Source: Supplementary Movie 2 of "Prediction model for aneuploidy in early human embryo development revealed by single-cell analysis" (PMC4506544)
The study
The authors thaw human embryos frozen at the two-pronuclear (one-cell) stage, film them in culture up to about the eight-cell stage, then take them apart and measure chromosome content and gene expression in single cells.

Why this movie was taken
It is part of the description of how early embryos divide, and places two embryos side by side for comparison. Unstained, no fluorescent marker; brightfield, x10 objective, in an incubator at 37 °C. Each embryo was cultured in a microwell of a custom dish. Left panel labelled V3D2, right panel V5C2 (identification labels). Images were captured every 5 min. The time stamps at the top are cut off by the frame edge and differ between panels (about 00:0 left, 05:0 right, in the first frame), so the panels may not share a clock. Multi-capture images (different focal planes of the last time point) are added at the end: changes there are focus, not time. The red numbers at the bottom are not explained. Many frames are repeats. No scale given.

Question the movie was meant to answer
How does each embryo divide, when, and into how many cells, and do the two differ?

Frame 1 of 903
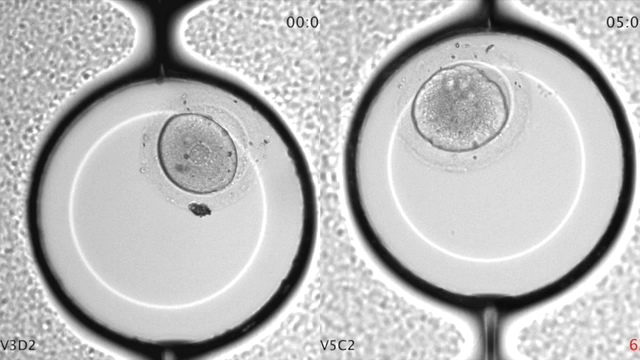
Each microwell holds one human zygote, a fertilized egg thawed at the two-pronuclear stage and still enclosed in its glycoprotein shell, the zona pellucida. At this stage the maternal and paternal genomes lie in separate pronuclei, which meet near the center, replicate their DNA, and break down as the first mitotic spindle forms. Cleavage then partitions the large cytoplasm into smaller blastomeres without growth, running largely on proteins and mRNAs stored in the egg until the embryo's own genome takes over, mainly around the four- to eight-cell stage. The sperm usually supplies the centrioles that organize the spindle, so an extra or faulty spindle pole can split the egg into more than two cells and scatter its chromosomes. The movie tests how regularly each embryo divides.

Both embryos are still single cells, with one unbroken cortex and no furrow. V3D2 shows a rounded, finely bordered structure near its center, probably a pronucleus or two overlapping, which would place it before mitosis. V5C2 has coarser cytoplasm with several clear vacuole-like bodies near one edge, and no pronucleus I can identify. V3D2's smaller, oval cell sits in a wide perivitelline space, perhaps from incomplete re-expansion after thawing or simply natural variation.

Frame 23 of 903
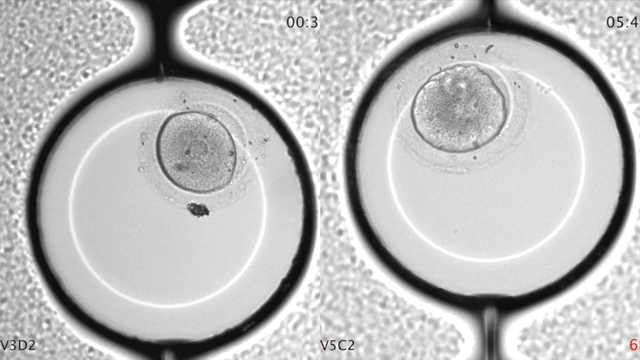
Neither zygote has begun to cleave, but the cortex of V5C2 has become more active. Its outline, which had one shallow dent at first, is now gently scalloped along the side near the clear bodies, a fold starts to run inward beside them, and those bodies have shifted and look less distinct. The actin-myosin layer under the membrane is probably contracting unevenly there, while the rest of the membrane stays smooth. Such ruffling does not mean the cell is in mitosis. A paler, roughly rounded patch lies near the middle of the granular cytoplasm and could be a pronucleus out of focus, and no furrow has formed.

V3D2 keeps its bordered central structure in place through roughly half an hour on its own clock. That persistence supports an intact pronuclear envelope, meaning the zygote is still in interphase and its chromosomes have not yet been released to a spindle. The cell becomes slightly less oval without clearly growing, so the change looks like relaxation or minor reshaping of the cortex, with no evidence of post-thaw re-expansion over this interval.

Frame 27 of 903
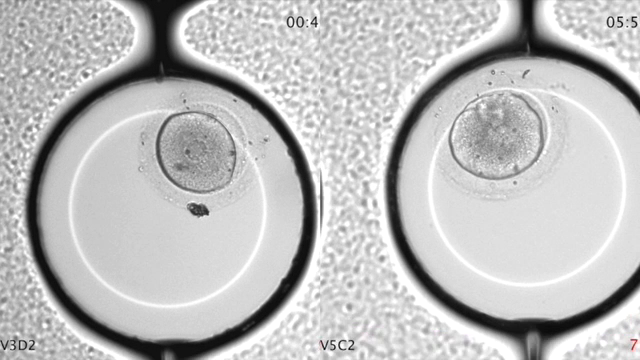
V5C2's cortex keeps reworking itself, with its contraction becoming more local. Over about 10 minutes the scallops beside the perivitelline space become shallower, while beside the clear bodies the border stays uneven and the dark fold there runs deeper into the cytoplasm. Actomyosin tension is probably concentrating at that site. This could be the first sign of a cleavage furrow, but a fold on one side, with no matching indentation opposite, could equally be a passing ruffle, so I would not call it cytokinesis yet.

The granular cytoplasm and its paler outer zone keep about the same distribution, so there is no sign that organelles are being drawn inward before division. The paler patch near the middle of the cell is still there and could be a pronucleus out of focus.

V3D2 does not visibly change. Its bordered central structure persists and its cortex stays smooth, so it still appears to be in interphase.

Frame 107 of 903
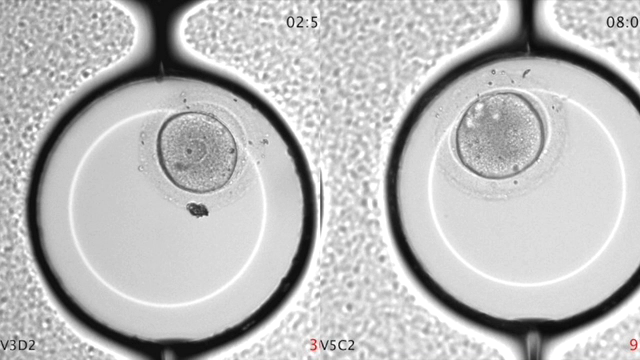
V5C2 smooths its cortex during this interval of roughly two hours, without dividing, and is probably still in interphase. A pale, rounded, faintly bordered area beside its centre, the size of a pronucleus or an overlapping pair, becomes distinct by about 06:00. It grows faint from about 07:10, but a trace of it remains in the same part of the cell, on the side away from the clear bodies, at the end. Gradual fading with a lasting trace fits a pronucleus drifting out of focus better than envelope breakdown, which would remove the border abruptly. The inward fold vanished without a furrow, so it was a passing ruffle.

The broad cell also becomes rounder and slightly smaller in outline, probably through even actomyosin tension, while the clear bodies stay gathered near one edge.

V3D2 keeps its bordered central structure and smooth oval outline, so it still appears to be in interphase.

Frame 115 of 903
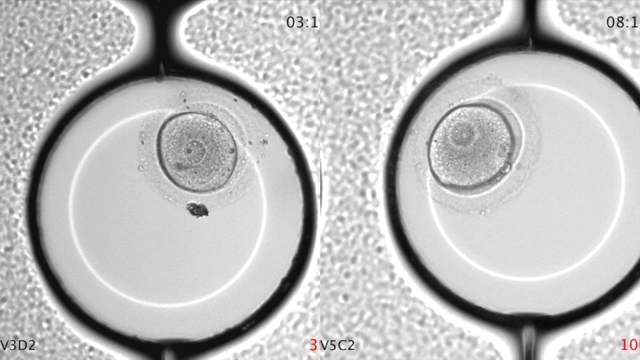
V5C2 is still in interphase, and the zygote has turned over, bringing its nucleus into view. A rounded, bordered body about the size of a pronucleus is now visible off-centre and persists across the following time points. A large vacuole remains an alternative.

The turn happened between two neighbouring time points, together with a shift of the well, so handling or refocusing probably disturbed the embryo. Seen from the other side, the pale area that had grown faint beside the centre would lie about where the bordered body now sits, so the two are probably the same pronucleus. The bright clear bodies disappear, while small vesicles appear near another edge. Those may be the same vacuoles at a different depth, since refocusing can reverse their contrast. A small refractile body in the perivitelline space is probably a polar body. The cortex stays smooth, with no furrow.

V3D2 retains its central bordered structure and has not divided.

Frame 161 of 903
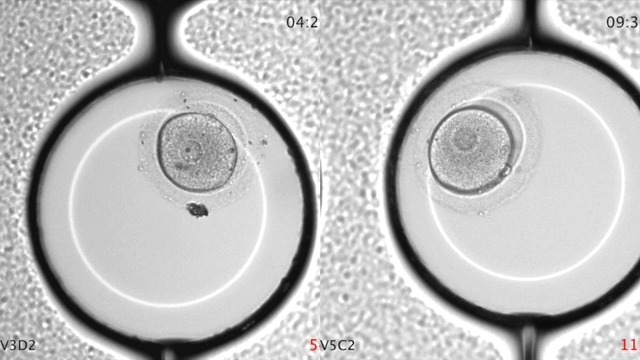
V5C2 is still in interphase, with its nucleus intact. The bordered body persists for a further 75 minutes or so and, mainly in the second half, comes to lie slightly closer to the centre. A persistent, slowly centring body fits a pronucleus better than a vacuole. In other mammalian zygotes, microtubules with dynein, helped by actin, carry pronuclei inward so that the spindle forms centrally. That could be happening here, but the shift is small, under a tenth of the cell's radius or so, and slight rolling of the cell could also produce it.

The cortex loses its angular bulge and becomes nearly circular, probably as actomyosin tension evens out, while the vesicles near the edge fade, by shrinking or leaving focus. Rounding often precedes mitosis, but no furrow is present.

V3D2 does not visibly progress: its central pronucleus-like structure persists for over an hour, so it too remains undivided and probably in interphase.

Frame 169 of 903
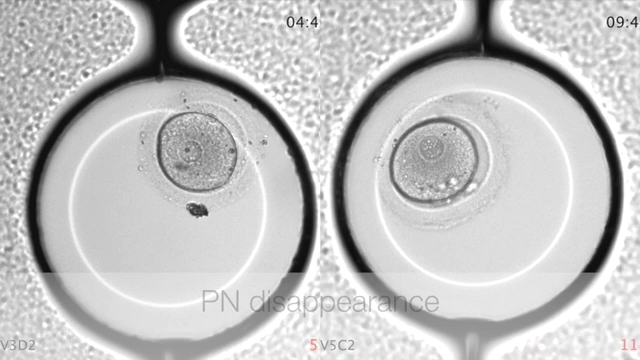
Both zygotes are still in late interphase, close to releasing their chromosomes to the first spindle. The authors' caption now announces pronuclear disappearance, but the bordered nuclear body remains visible in each cell, so neither envelope has visibly broken down yet.

V5C2's off-centre body now shows several small bright spots inside a round border. These are probably nucleolar precursor bodies, the dense structures around which chromatin gathers in zygotic pronuclei, and they make a vacuole unlikely. The spots appeared as the well shifted and the focus changed, so they had probably been there all along. The clear bodies near one edge returned at the same moment, so their earlier fading was probably a focus effect and not shrinkage. The cell also looks slightly more oval, but refocusing or rolling could explain that, and no furrow has formed.

V3D2 keeps its central pronucleus-like structure and smooth cortex for roughly another 20 minutes, with no visible progress.

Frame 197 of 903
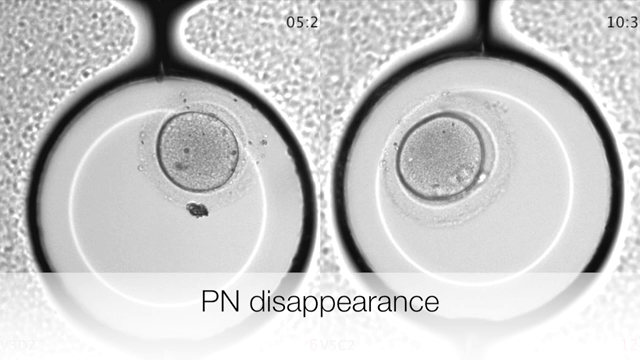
Both zygotes now appear to enter their first mitosis: the pronuclear envelopes break down, giving the spindle access to the parental chromosomes. In V5C2, the nucleolar precursor bodies fade first, leaving a faint border in the time point after about 10:10, and by about 10:20 the border is lost too. This order fits mitotic kinases dismantling nucleoli and then the lamina and envelope, though brightfield cannot show the molecules. The nearby clear bodies remain visible, so a focus change is an unlikely explanation.

V3D2's central border fades at about 05:00 to 05:10, leaving granular cytoplasm. A dark spot that lay within or over the nuclear area persists, so it is probably a cytoplasmic inclusion and not a nucleolus. Both cells look slightly rounder, perhaps from mitotic cortical tension, but neither has a furrow. The near-simultaneous loss does not show equal timing, because the panel clocks differ by about five hours and the clips may have been aligned on this event.

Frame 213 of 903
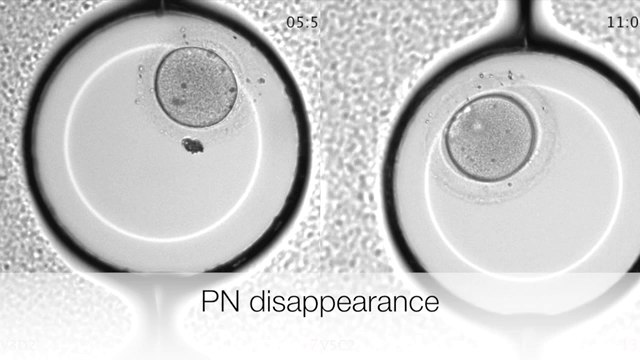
Both zygotes are probably in early mitosis, assembling the first spindle, and neither has begun to cleave. No pronuclear border reappears in either cell over roughly half an hour, even though V3D2 is viewed at a slightly different focus and V5C2 in a new orientation. That strengthens the case for true envelope breakdown. In other human zygotes, the spindle organizes slowly around the parental chromosomes, and this period can determine whether it becomes bipolar or multipolar. Brightfield cannot show which is happening here.

V5C2's clear bodies move to nearly the opposite side of the cell between two neighbouring time points late in the interval, together with a shift of the well. A dark particle just outside the cell and the material on the zona return to where they lay before about 08:05, so the embryo has turned back over as a whole, with no streaming of its cytoplasm. In this same orientation the pale pronuclear area seen earlier is now gone. The pale round spot inside the cell is probably one of the clear bodies, not a re-formed nucleus.

V3D2's dark inclusions keep their arrangement, and both cortices remain smooth and unfurrowed.

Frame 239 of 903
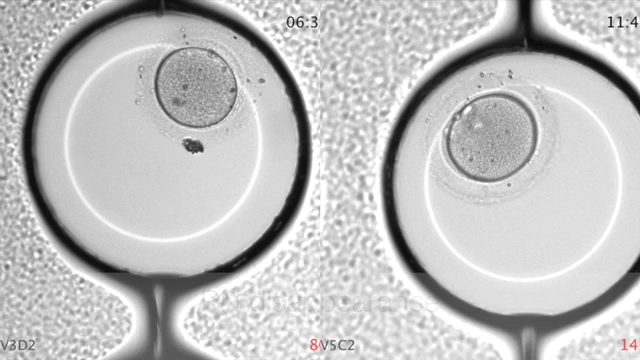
Both zygotes remain in their first mitosis with no sign of cytokinesis. Over about 40 minutes neither cortex indents, and no pronuclear border returns, so each cell is now roughly an hour and a half past its apparent envelope breakdown. That delay is not abnormal: in other human zygotes, furrowing comes about two to three hours after pronuclear fading, while the spindle gathers and aligns the parental chromosomes. The spindle checkpoint is probably delaying anaphase during this time, and without anaphase there is no midzone signal to place a furrow. Brightfield cannot show how many poles either spindle has.

In V5C2, the clear bodies and small dark inclusions move only slightly and keep their general arrangement near the cortex, so the cytoplasm is not being rearranged on a large scale, and the earlier turn of the whole embryo is not repeated. V3D2's inclusions also stay almost in place, and its outline remains smooth and round.

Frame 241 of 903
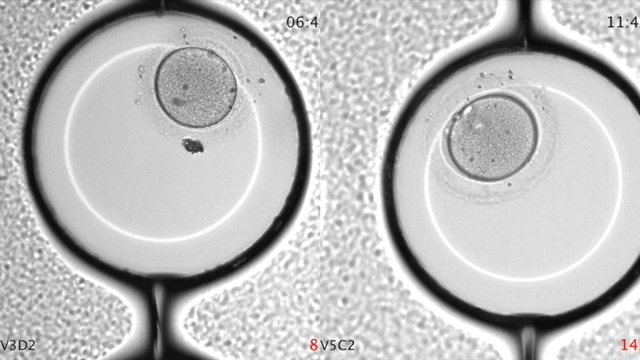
Neither zygote visibly advances over this interval of about five minutes or less: both remain single cells, probably still in their first mitosis. Neither cortex indents, no pronuclear border returns, and the cytoplasmic inclusions in V3D2 and the clear bodies in V5C2 hold their places. Only the authors' caption on pronuclear disappearance has faded out, which is not a biological change.

The stillness says little about the spindle, because chromosome capture and alignment can go on inside a granular cytoplasm that looks unchanged in brightfield. It does suggest that neither cortex has yet responded to anaphase signals. In other animal cells, the midzone and astral microtubules then activate RhoA in a narrow band, and the actomyosin ring that follows pulls in the membrane.

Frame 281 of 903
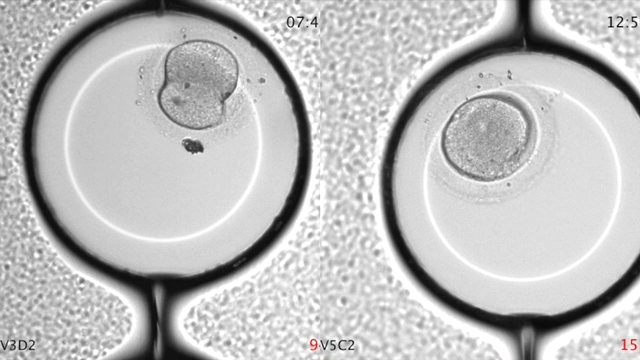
V3D2 has begun its first cytokinesis, which implies that anaphase has started. Its cortex is still round at about 07:30. By about 07:40 the cell has lengthened and its sides have flattened, and one time point later it indents on two opposite sides, outlining two lobes still joined by broad cytoplasm. An actomyosin ring is probably constricting there under RhoA control. This comes about two and a half hours after pronuclear fading, as in other human zygotes, where furrowing follows envelope breakdown by about 150 minutes on average (PMC11199590). The indentations suggest one main division plane, although the side near the dark inclusion is angular, and a third blastomere cannot be excluded until the furrow closes.

V5C2 starts to deform at nearly the same interval after fading, but unevenly. From about 12:30 its membrane draws away from a widening dark crescent along one side. By about 12:45 the cortex notches at one place there, and by 12:50 the notch is a dark cleft with small blebs beside it and granular cytoplasm gathered inside a paler rim. The cleft may be a furrow starting on one side, but no matching indentation is visible opposite. This could be an early sign of disordered furrowing or of a furrow lying along the viewing axis.

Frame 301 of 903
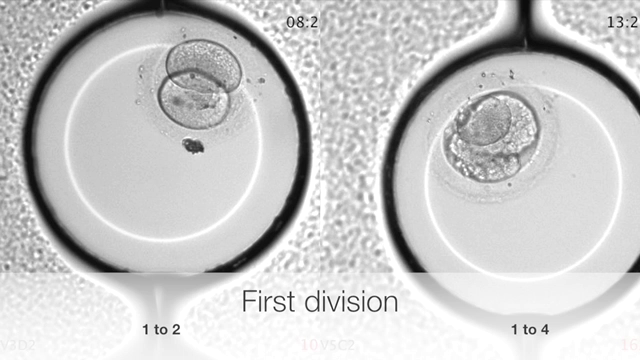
V3D2 completes a two-way cytokinesis, while V5C2 partitions its cytoplasm along several borders at once. In V3D2 the opposed furrows close between about 07:45 and 07:50, leaving two similar-sized, partly overlapping blastomeres. The angular lower cell then rounds up by about 08:20, probably as cortical tension evens out after the ring has closed, while a patch of ragged, granular material appears near the contact. No third cell appears, which resolves my earlier doubt and fits a bipolar spindle, although it cannot prove correct chromosome segregation.

V5C2's one-sided cleft is now joined by a second ingression, so its cleavage looks disordered. By about 13:00 a sharp curved border has cut in from another part of the cortex, and vesicle-like blebs crowd the side near the cleft. Over the next 20 minutes further borders close around a rounded granular body. Its two edges continue into neighbouring lobes, so it is probably where those lobes overlap and not a cell of its own; a separate, bleb-rich lobe lies beneath. The authors label this "1 to 4", but I can follow only about three lobes so far among the membranes and possible fragments. A multipolar spindle, perhaps from extra centrosomes, could place several furrows together; failed cortical control with fragmentation could look similar.

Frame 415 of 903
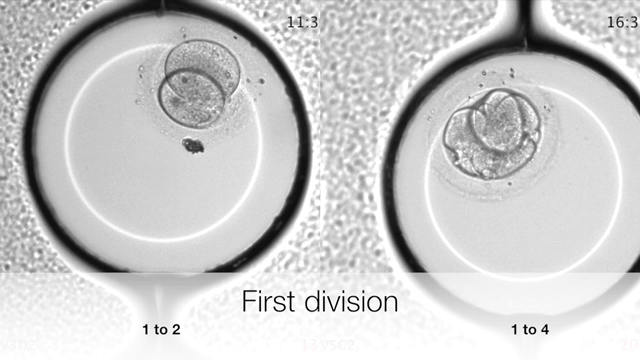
V5C2 resolves its disordered cleavage into several large blastomeres, perhaps not all at the same moment. The fastest change comes first: within about 40 minutes, the bleb-filled cytoplasm separates into broad, smooth-edged lobes, with vesicles left mainly in clusters between them. From about 13:40 three large outlines can be followed, and the dark granular areas between them are where they overlap. Blebs then gather along one side between two of these cells, and only from about 15:50 does a smooth-edged lobe stand out there. It could be a fourth blastomere that separated late, or one that was hidden until the cells slid apart. By about 16:30 one rounded profile lies over the others, with small fragments at the rim. The authors' count of four is plausible, though overlap still prevents me from confirming it. Lobes this large make fragmentation alone less likely and favor a multipolar spindle setting several furrows, which would probably distribute chromosomes unequally. Most blebs have gone, perhaps reabsorbed as cortical tension recovered.

V3D2 stays at two cells for about three hours, but its surface is not quiet at first. A ragged-edged granular lobe beside the contact spreads across the lower blastomere until about 09:30, and that cell becomes angular near 09:20. By about 09:50 the ragged edge has gone and the cell is round again, so this was probably passing membrane ruffling or cortical contraction after cytokinesis. The dark inclusions stay visible. Both cells are probably in interphase, though I cannot identify nuclei.

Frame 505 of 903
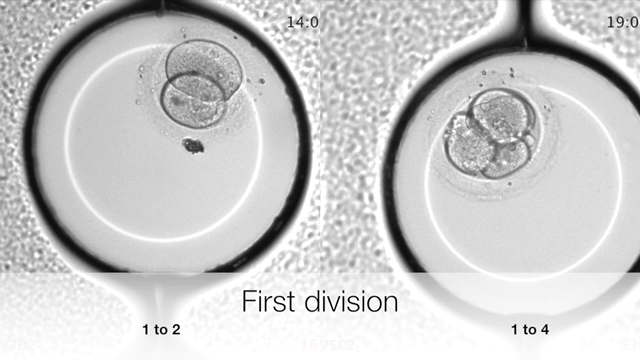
V5C2's blastomeres are settling against one another after the disordered cleavage, with no clear sign of a new division. Over about two and a half hours, the overlying cell gradually slides off its neighbours and rounds up, the left-hand cell becomes fuller and rounder, and a smaller cell with bright vesicles becomes distinct beneath them. Cortical tension rounding each cell, together with adhesion and confinement by the zona, probably drives this slow packing. Three large profiles are now clear. A second curved border at the upper cell could belong to a fourth blastomere behind it, so the authors' count of four remains plausible but unconfirmed. A small rounded body at the lower rim is lost from view, through resorption or simply by moving out of focus. The unequal sizes fit an uneven partition of cytoplasm, but do not reveal chromosome content.

V3D2 remains at two smooth blastomeres, with no furrow, and the dark inclusions it inherited from the zygote keep their places. It is probably still in interphase, though no nucleus can be identified with confidence.

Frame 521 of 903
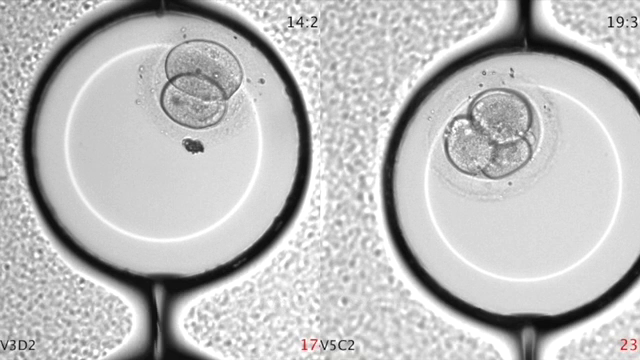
V5C2's blastomeres continue to settle against one another over roughly 25 minutes, without dividing again. The second curved border beside the upper cell narrows progressively and merges with that cell's outline. A fourth blastomere may be sliding further behind it, or the border may have been a fold of the same cell that smoothed out as cortical tension rounded it. This leaves the authors' count of four possible but removes some of the visible support for it. The left-hand cell also shows a rounder upper edge next to its neighbour, probably through slow reshaping at the contact. A small dark spot becomes visible inside it and persists, but it could be an inclusion coming into focus, so I would not call it a nucleolus.

V3D2 remains at two smooth blastomeres with no furrow, now about six and a half hours after cleavage. That pause fits a continuing second cell cycle, since in other human embryos the two-cell stage commonly lasts around ten to twelve hours.

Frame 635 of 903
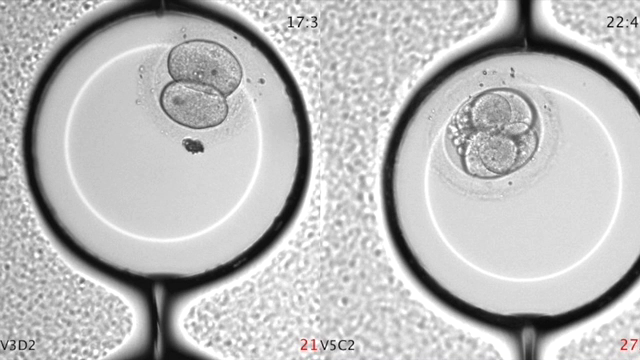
V5C2's blastomeres are rearranging and shedding or exposing vesicles, with no furrow seen. From about 20:00 the upper cell's rounded profile separates from a wider outer border and slides across it. This makes a fourth blastomere behind it more likely than the membrane fold I considered earlier, and strengthens the authors' count. By about 21:40 the left-hand cell becomes angular and pulls away from the zona, and vesicles, probably blebs or fragments, crowd the space. Over the next hour a round granular profile forms over the lower cells. Its edges run into the outlines of the two lower blastomeres, so it is probably where they overlap as the left-hand cell moves over its neighbour; a new daughter is less likely without a furrow. A pale lens beside the upper cell likewise lies between the outer upper border and the right-hand cell's outline, so it too is probably an overlap.

V3D2 remains at two cells nearly ten hours after cleavage. Late in the interval, around 17:00 to 17:30, its blastomeres overlap less and meet along a flatter boundary, probably through shifting adhesion or cortical tension. Neither has a furrow.

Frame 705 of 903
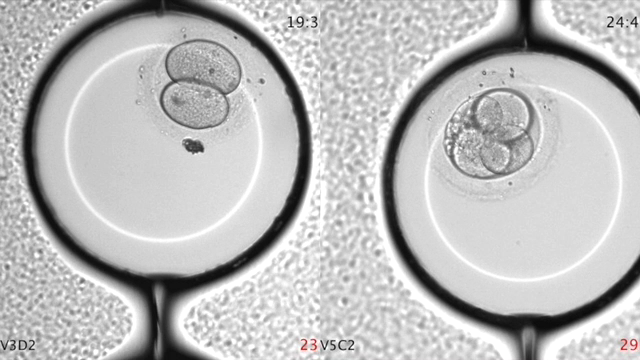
V5C2's blastomeres re-round and spread apart without a visible furrow, so nothing here points to renewed cleavage. Most of the change comes in the last 40 minutes or so. The left-hand side regains a smooth, full border, the vesicles beside it become less prominent, and the right-hand cell rounds up. Recovering cortical tension probably drives this, perhaps with some blebs retracting, although others may simply be covered by the cell.

As the cells slide, the granular profiles within the upper and lower pairs narrow, while the pale lens between the upper and right-hand cells widens. Profiles that shrink or grow as their neighbours move are what overlaps should do, and their edges still continue into the outlines of whole cells. Four large outlines now best explain the arrangement, supporting the authors' count. A small round body inside the upper cell's outline could be a fragment or a nucleus.

V3D2 remains at two cells about 11.7 hours after cleavage, with no furrow. That is an ordinary length for a human two-cell stage: among transferred embryos the median second cycle was about 11.5 hours, and a quarter took more than 12.3 (PMC7676704).

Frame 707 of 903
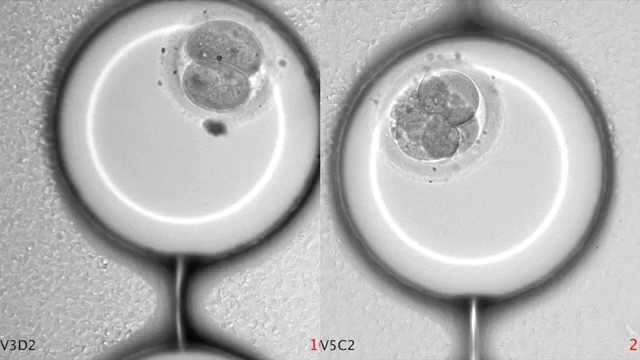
Neither embryo has visibly divided. The time stamps are gone and sharpness changes abruptly throughout both wells, so this is probably the start of the focal series and the differences reflect depth, not development.

The new plane helps with the cell count in V5C2. Its upper and lower granular profiles now look darker than their surroundings, with rounded borders that run into the outlines of neighbouring blastomeres. That is expected where light crosses two layers of cytoplasm, so it supports reading them as overlaps and not as extra daughters. Four large, partly stacked blastomeres remain the best explanation, agreeing with the authors' one-to-four label, although a cell lying directly behind another cannot be excluded from one plane. Vesicles still crowd the left side, so some blebs or fragments probably persist there.

V3D2 still shows only two blastomeres meeting at a single boundary. Refractile material in the cleft between them could be a polar body or small fragments, previously out of focus.

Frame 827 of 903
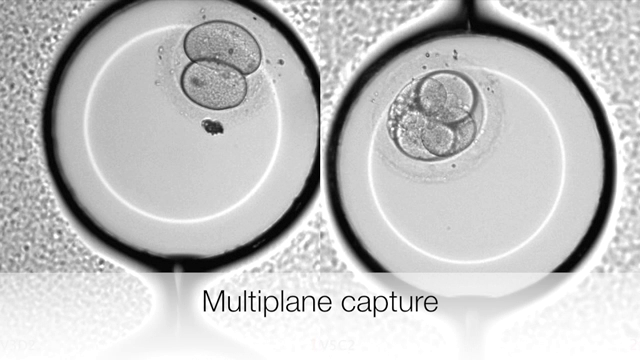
The embryos have not advanced: the authors' caption confirms a focal series of the last time point, so this interval shows how the cells are stacked and nothing about their activity over time.

V5C2's blastomeres now have sharp membranes that can be followed through one another. The upper-right cell overlaps the cell on the vesicle side and the lower right-hand cell, the two lower cells overlap each other, and a fourth overlap becomes clear between the vesicle-side cell and the lower left-hand cell. These four rounded profiles hold their positions through focus and stay some 10 to 20 percent darker than the single cells beside them, as expected where light crosses two layers of cytoplasm. Four blastomeres packed in a ring, each overlapping its two neighbours, explain all the large outlines, so extra daughters or nuclei are not needed, though a cell hidden directly behind another is not fully excluded. Vesicles along the left side resolve as many small, separate round bodies, probably fragments or blebs left from the disordered cleavage.

V3D2 keeps two smooth, overlapping blastomeres at every plane, with no third cell, supporting a regular two-way division. The refractile material in its cleft fades, so whether it was a polar body, fragments or an optical effect remains open. I cannot identify nuclei in either embryo with confidence.

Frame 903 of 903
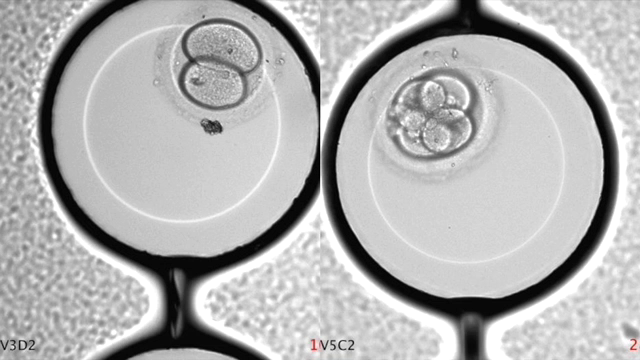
The embryos remain at their final recorded stage, since this is still the focal series and the differences are of depth. V3D2 has two blastomeres at every plane. An elongated sliver beside the contact becomes distinct in the last plane. It lies just inside the lower cell's outline, away from the refractile material seen earlier at the edge of the cleft, and continues from the upper cell's lower edge, so it is probably a narrow overlap between the cells with a small inclusion, although a flattened fragment is possible.

In V5C2, the rounded profiles between blastomeres keep their places while their rims brighten, and on average their centres remain no brighter than the single cells beside them, as expected for overlaps. A spot inside the lower one could be an inclusion and does not establish a nucleus. More rounded bodies stand out along the left side, probably fragments; the largest is probably the overlap between the vesicle-side and lower left-hand cells, so four large blastomeres remains the best count, with a small hidden cell not excluded.

Overall, V3D2 divided once, nearly evenly, into two, whereas V5C2 cleaved directly into about four, starting at a similar interval after pronuclear fading. A multipolar spindle is a likely cause, but only the single-cell chromosome analysis can show how the genomes were shared.

